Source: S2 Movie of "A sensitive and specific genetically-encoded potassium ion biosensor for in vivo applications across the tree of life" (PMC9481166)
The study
The authors engineer GINKO2, a green fluorescent K+ sensor, and test it in bacteria, plants, mice and flies. In plants they use living Arabidopsis thaliana seedlings that express it throughout under the constitutive g10-90 promoter.

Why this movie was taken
It is part of the salt-stress test, here in the mature root. Seedlings were first depleted of K+ for 6 h (0 mM KCl plus 2 µM valinomycin, a K+ ionophore), then imaged in a microfluidic chip on a spinning disk microscope. Control solution was replaced by 100 mM NaCl at time 0 (label "Salt on"). Three panels show the same root: GINKO2 excited at 488 nm (green), GINKO2 excited at 405 nm (magenta), and the overlay. Emission is 500-550 nm for both. The 488/405 ratio rises with K+; the sensor is also sensitive to pH. There are 37 frames; the printed clock runs from -06:00 to 12:00, apparently min:s, so about 30 s per frame. No scale bar is visible.

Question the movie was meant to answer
Does the GINKO2 signal in the mature root change when NaCl is applied, and if so how, when and in which tissues?

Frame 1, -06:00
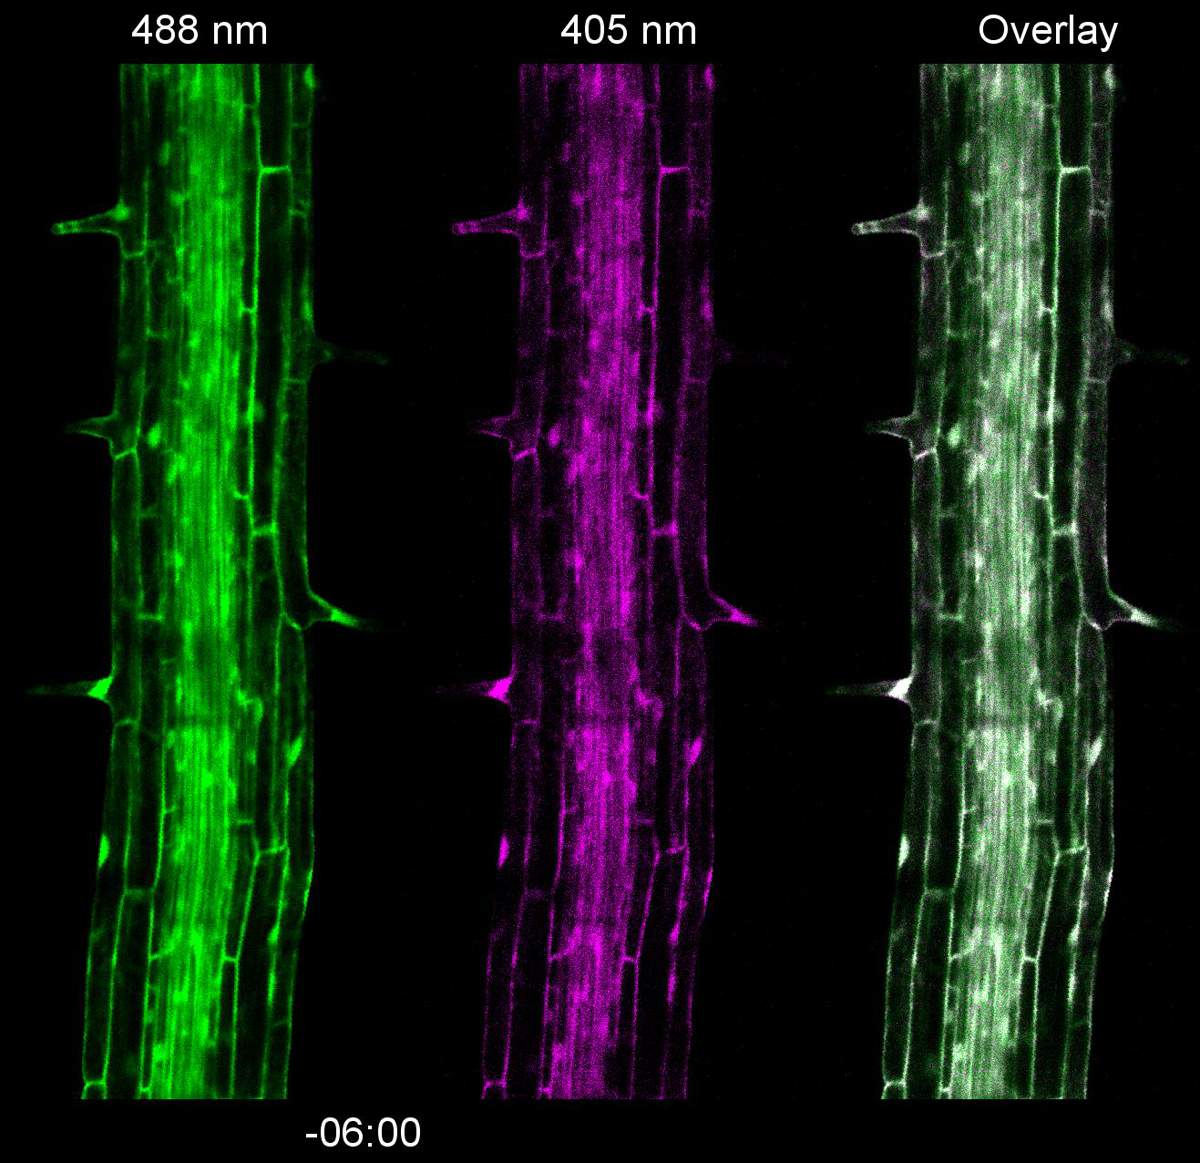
This is the mature zone of an Arabidopsis root, where elongation is over and epidermal cells have grown hairs into the medium. Inside the epidermis lie cortex and endodermis, then the stele, whose narrow, elongated vascular cells carry water and ions along the root. The large outer cells confine GINKO2 to a thin layer of cytoplasm pressed against the wall by a dark central vacuole; the brighter spindle-shaped bodies are probably nuclei. The stele shines most, probably because its slender cells pack more cytoplasm into the optical section, so brightness alone does not mean more K+.

From other work, root cells take up K+ through channels and transporters powered by proton pumps, and use vacuolar K+ to buffer the cytosol. NaCl typically depolarises the plasma membrane, letting K+ leak out, and also withdraws water osmotically. The experiment asks whether these K+-starved cells lose still more, and in which tissues first.

Six minutes before salt, the root is at its depleted baseline: hairs and cell files are intact, with no obvious plasmolysis, and the sensor emits under both excitations in every tissue. The 488/405 balance is the reference for later change, but it gives no absolute K+ level here, and cytosolic pH could also shift it.

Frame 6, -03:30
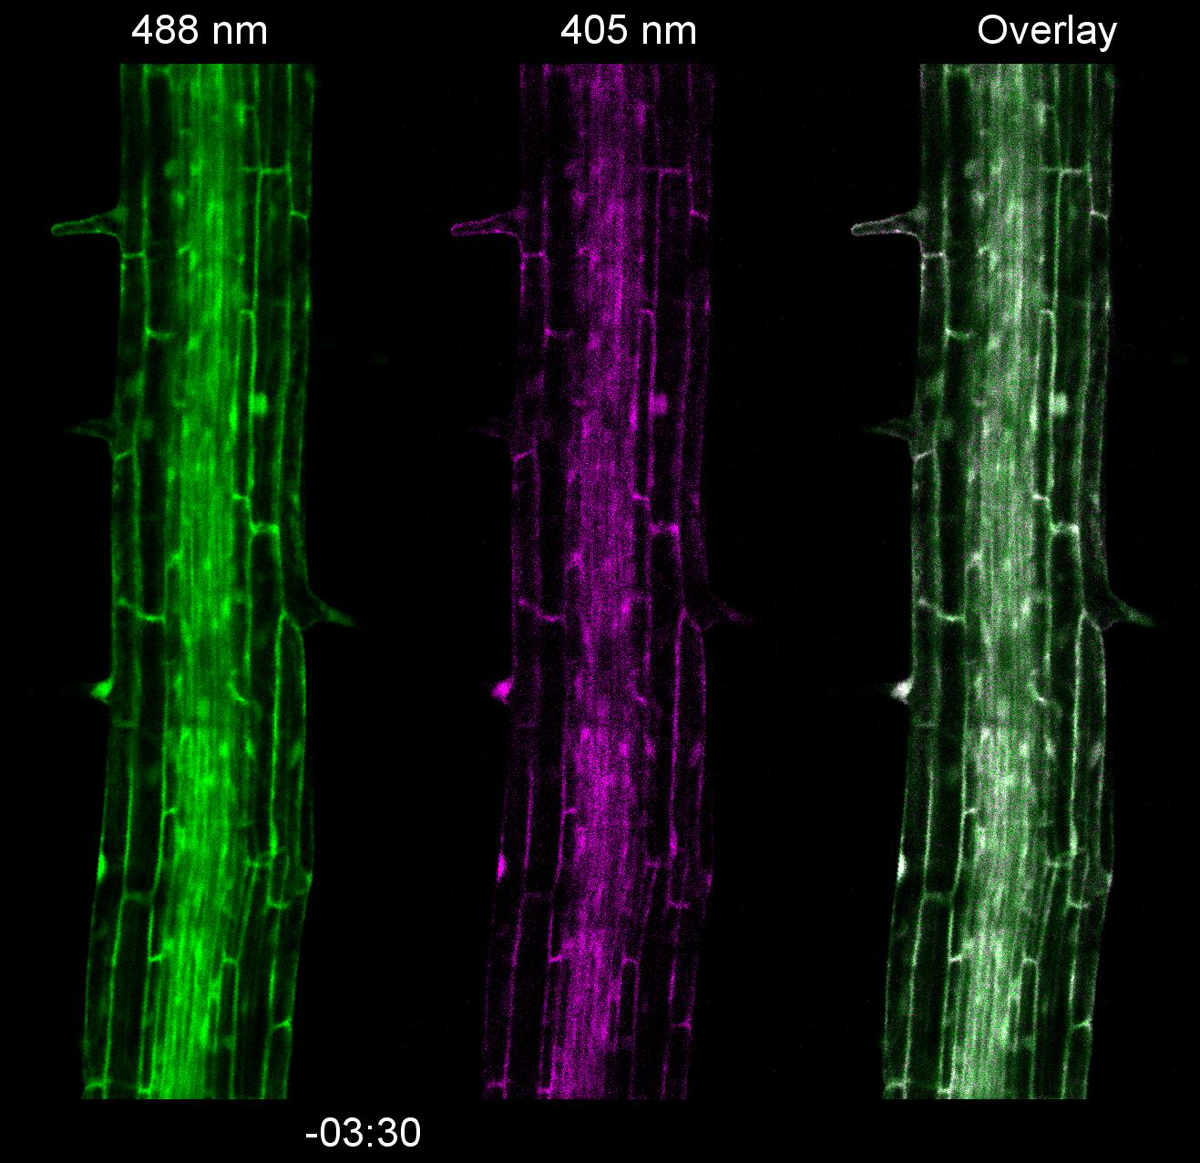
The depleted root is still unsalted, but its GINKO2 baseline is not quite flat: the 488/405 ratio creeps up by about 11% in the stele and 25-30% in the outer files between -06:00 and -03:30, fastest in the first 90 s and then slowing. Both signals fade, 405 nm more (about 23% in the stele, against 15% at 488 nm). Unequal bleaching is the simplest explanation, though a slight rise in K+ or cytosolic pH would shift the ratio the same way. The cell files keep their outlines and the cytoplasm stays pressed against the walls, so there is no sign of water loss or plasmolysis.

Several root hairs fade, one almost completely within the first 30 s, while new end walls and a rounded, probably nuclear body beside the stele come into view and persist. Because the hairs dim under both excitations, a small shift in focal depth explains this better than K+ loss. Cytoplasmic streaming and nuclear movement may contribute, but cannot be separated from it here.

The creep is smooth and runs in the same direction in every tissue. A K+ loss would have to push the ratio the other way, down, and would stand out against it.

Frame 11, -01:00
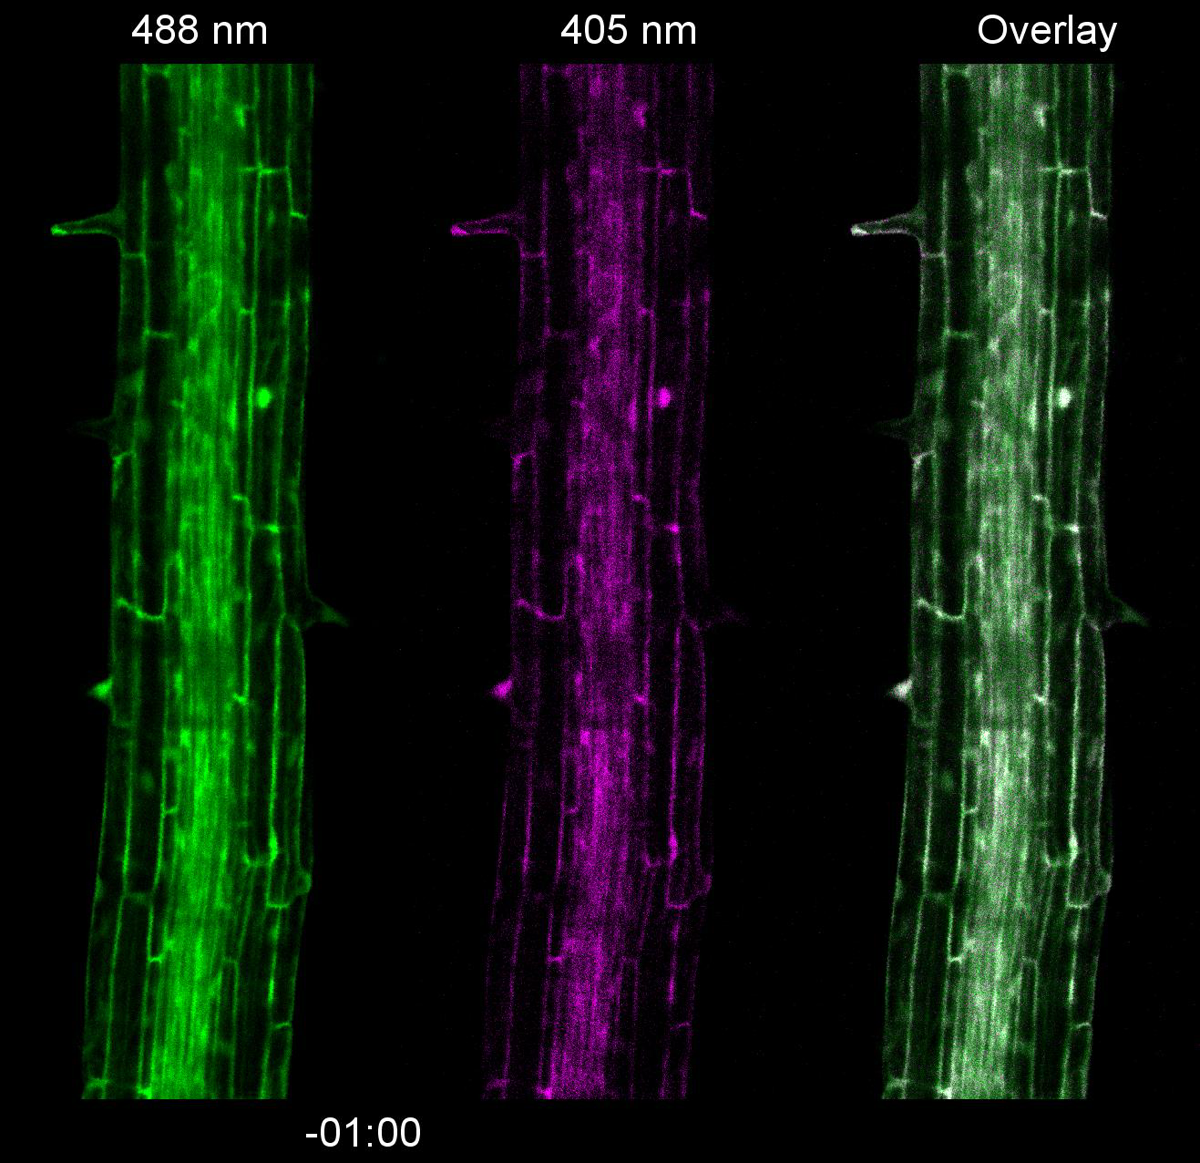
The root is still at its K+-depleted baseline one minute before salt: the 488/405 ratio now creeps up only about 4% in the stele and 7-12% in the outer files over these two and a half minutes, and no tissue shows a fall. The epidermal and cortical files keep their outlines, and the cytoplasm stays against the walls, so the cells appear to be holding turgor.

The visible activity is inside individual cells. The rounded body beside the stele, probably a nucleus, becomes more compact and brighter and sits slightly farther outward by -01:00. The tip of the upper root hair also brightens in the last minute, while a bright patch along the lower epidermis fades. These changes appear under both excitations, so they fit cytoplasm, nuclei and GINKO2 moving through the optical section better than a K+ change. Streaming is probably part of this, but continued focal drift could do the same.

The abrupt brightness step across the lower stele crosses several cell files in a straight line without a matching step in the ratio, so it is probably an image-tile seam, not a K+ boundary.

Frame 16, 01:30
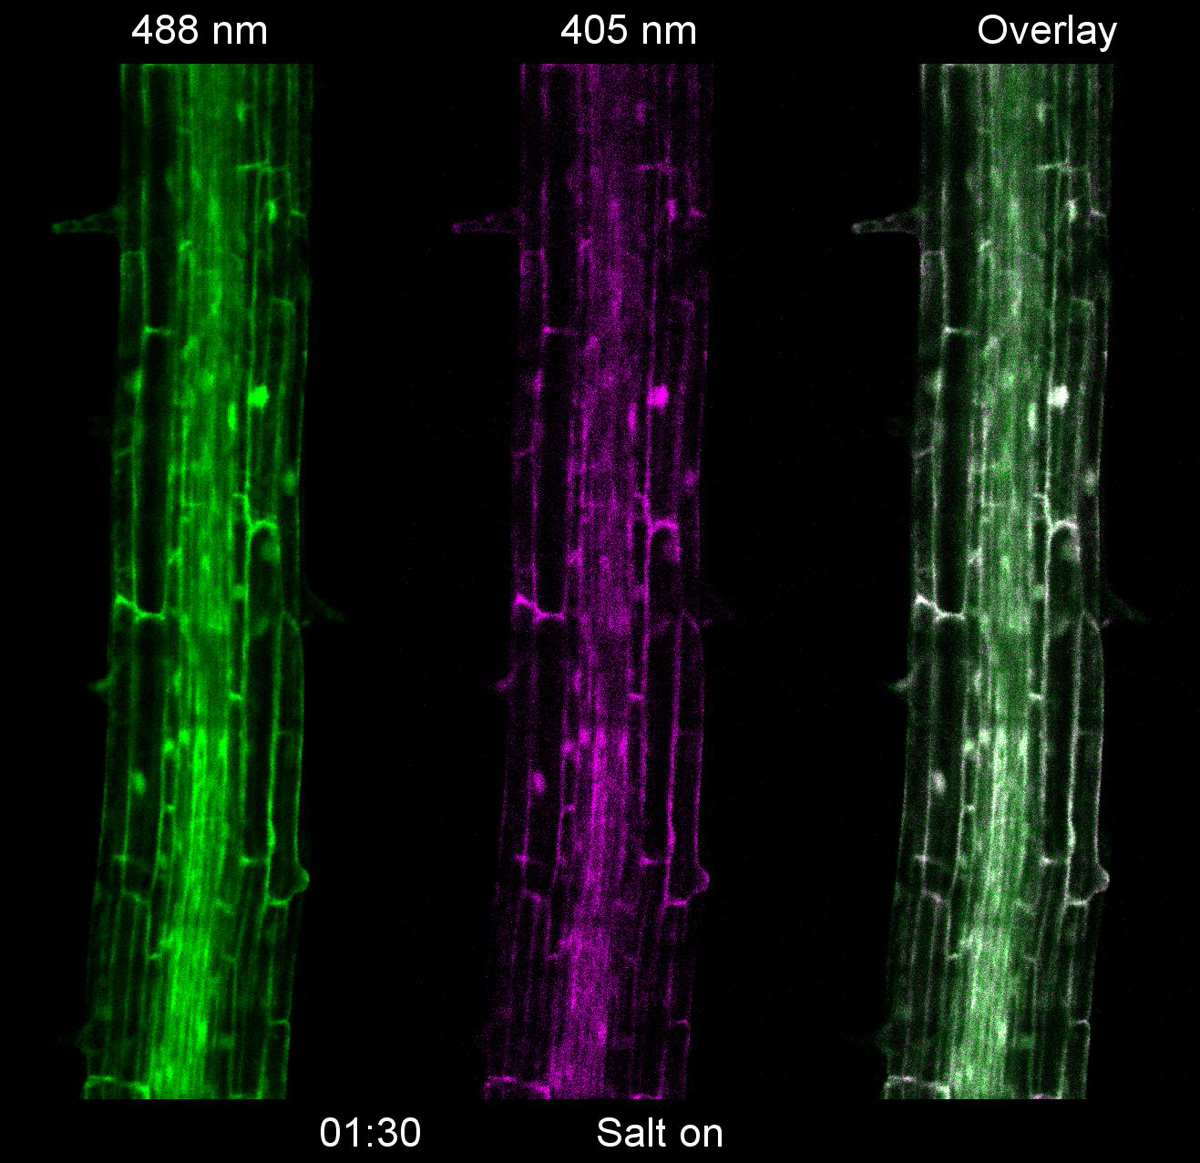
The root responds physically within 30 s of salt, most likely because the external NaCl draws water out and lowers turgor. Cells are steady through 00:00; by 00:30 one flank has moved inward, narrowing the visible root by roughly 1.5-4%, and its hair has dimmed. Hairs on the other flank dim by 01:00. Nuclei sharpen in the outer files, cytoplasm thickens at some cell ends, and one end beside the stele looks arched by 01:30, perhaps a protoplast starting to pull from its wall. Solution exchange could also push the root, but in the companion root-tip movie the tip shortens by about 5% in the same 30 s, which favours osmotic shrinkage.

GINKO2 then responds in two directions. In the stele the 488/405 ratio rises about 15% by 01:00 and mostly falls back by 01:30, mainly through 405 nm. The root tip shows a similar rise. Water loss concentrating cytosolic K+ is one guess; alkalinisation, reported after NaCl nearer the root tip (PMC9960406), or refocusing could do the same.

In the outer files the ratio is already about 25% below its pre-salt level at 01:30 as their 405 nm signal climbs. This reverses the baseline creep and is probably the start of K+ loss, though cytosolic acidification would look alike.

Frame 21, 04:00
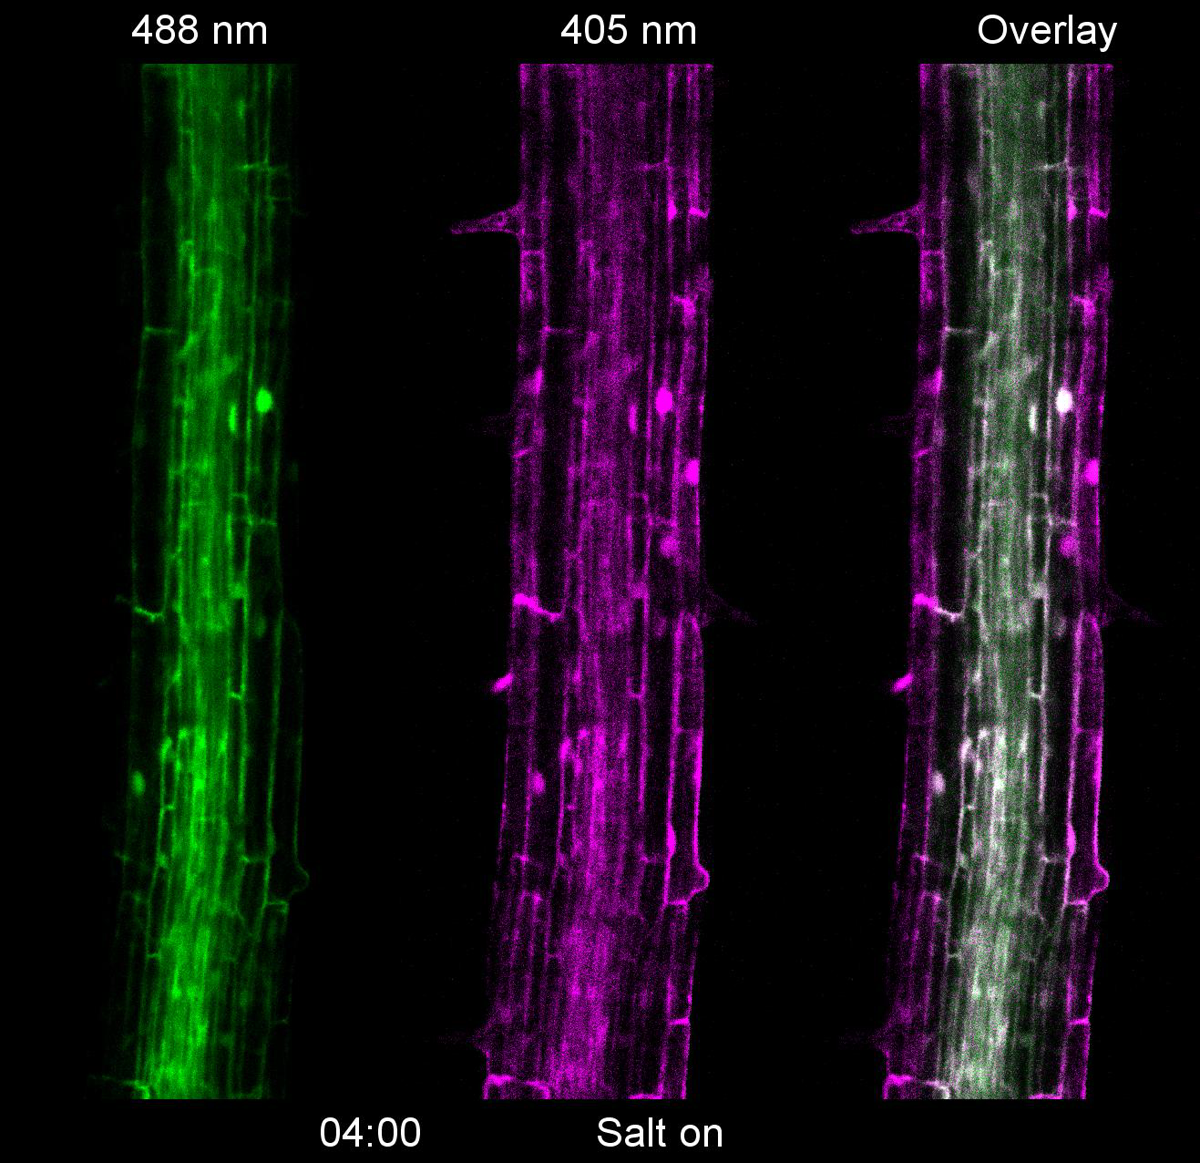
The epidermis and its root hairs now switch GINKO2 state: the 488/405 ratio collapses, as expected if salt drives K+ out of the cells that meet it first. On one flank the fall is abrupt, about fourfold between 02:00 and 02:30 and along the whole visible length at once. The other flank falls more gradually, from 02:00 to 04:00, probably because salt reaches it later in the chip. Two hairs on the first flank switch only at 03:00 and 03:30. The 488 nm signal almost disappears from hairs and many epidermal cells while 405 nm rises two- to threefold. Neither sensor loss nor defocus readily explains such opposite changes.

Epidermal nuclei shift with their cytoplasm. The stele has begun to respond too: its ratio drops below the pre-salt level from about 02:30 and is some 27% lower by 04:00, though out-of-focus light from the epidermis may add to this. The cortex lies in between, so the response is graded inward, probably because salt reaches the stele late or its cells retain K+ better. Depolarisation-driven K+ efflux is a likely cause, but cytosolic acidification would give the same ratio shift.

The arched cell end has straightened, which weakens the case for plasmolysis; the root stays only slightly narrower than before salt.

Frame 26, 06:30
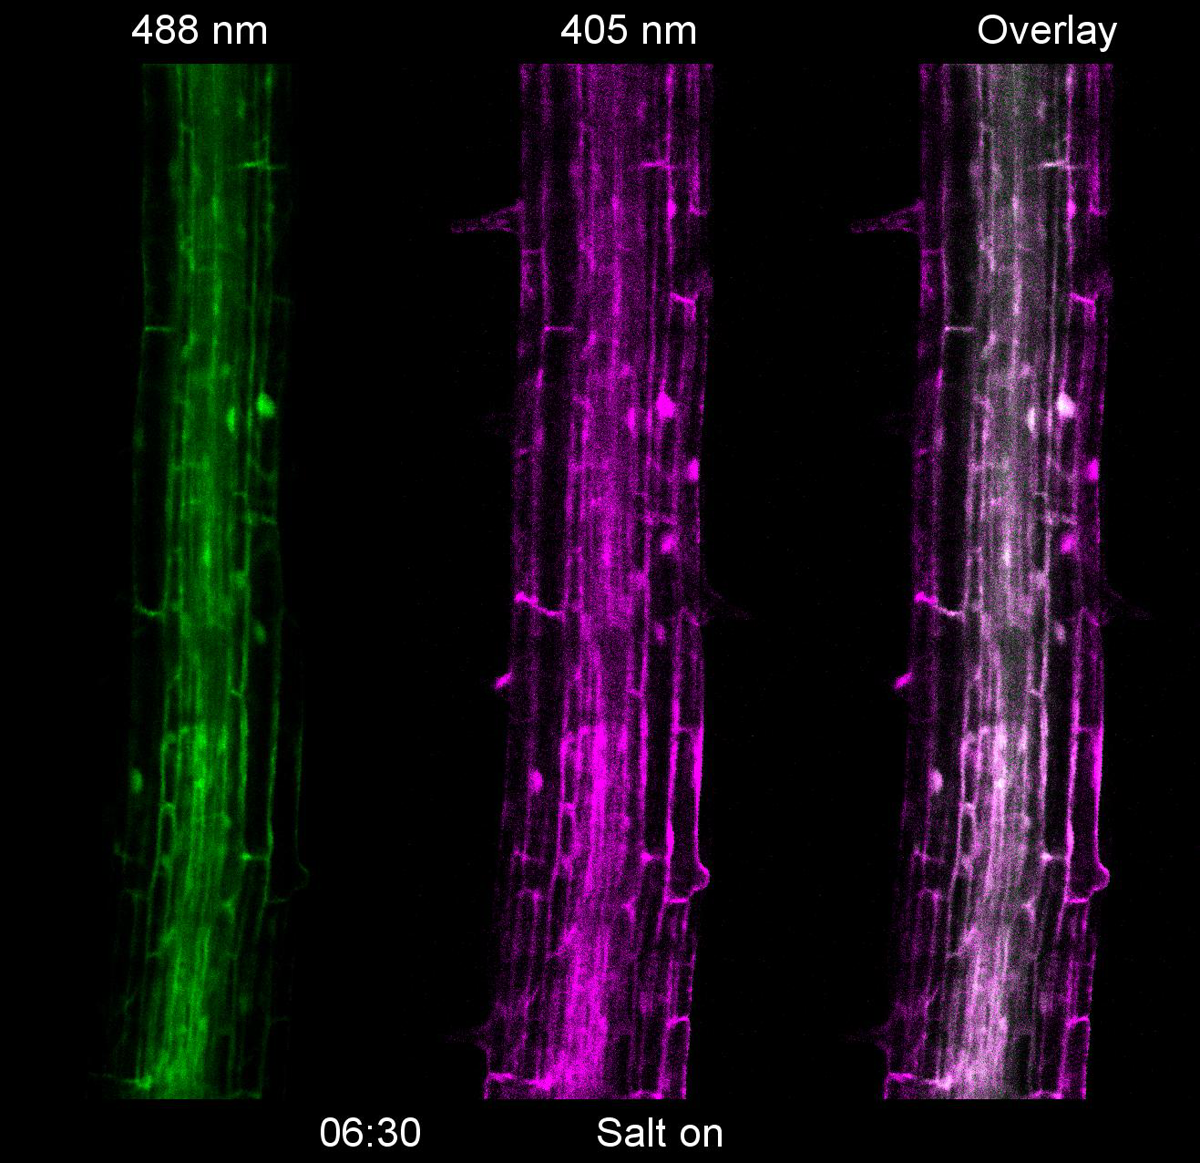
The GINKO2 shift deepens in the stele, so the inner tissues were delayed rather than protected. From 04:00 to 06:30 the vascular 488/405 ratio falls smoothly by another 42%, as 488 nm drops about 25% and 405 nm rises almost 30%. Bleaching or refocusing would not readily move the two in opposite directions. The stele reaches half its pre-salt ratio at about 06:00, some three and a half minutes after the epidermis did, and it slides gradually where the epidermis dropped steeply.

The nucleus beside the stele also loses 488 nm signal but stays bright at 405 nm. The lower stele shifts furthest and the core higher up lags, a modest gradient along the root that carries on smoothly across the tile seam.

Such a lag fits Na+ or depolarisation spreading inward, or K+ draining outward through plasmodesmata; the endodermal barrier may slow the salt's entry. Spreading cytosolic acidification remains an alternative. The epidermis stays at a low ratio without recovery, and the cell files remain intact, so gross cell collapse does not explain the change.

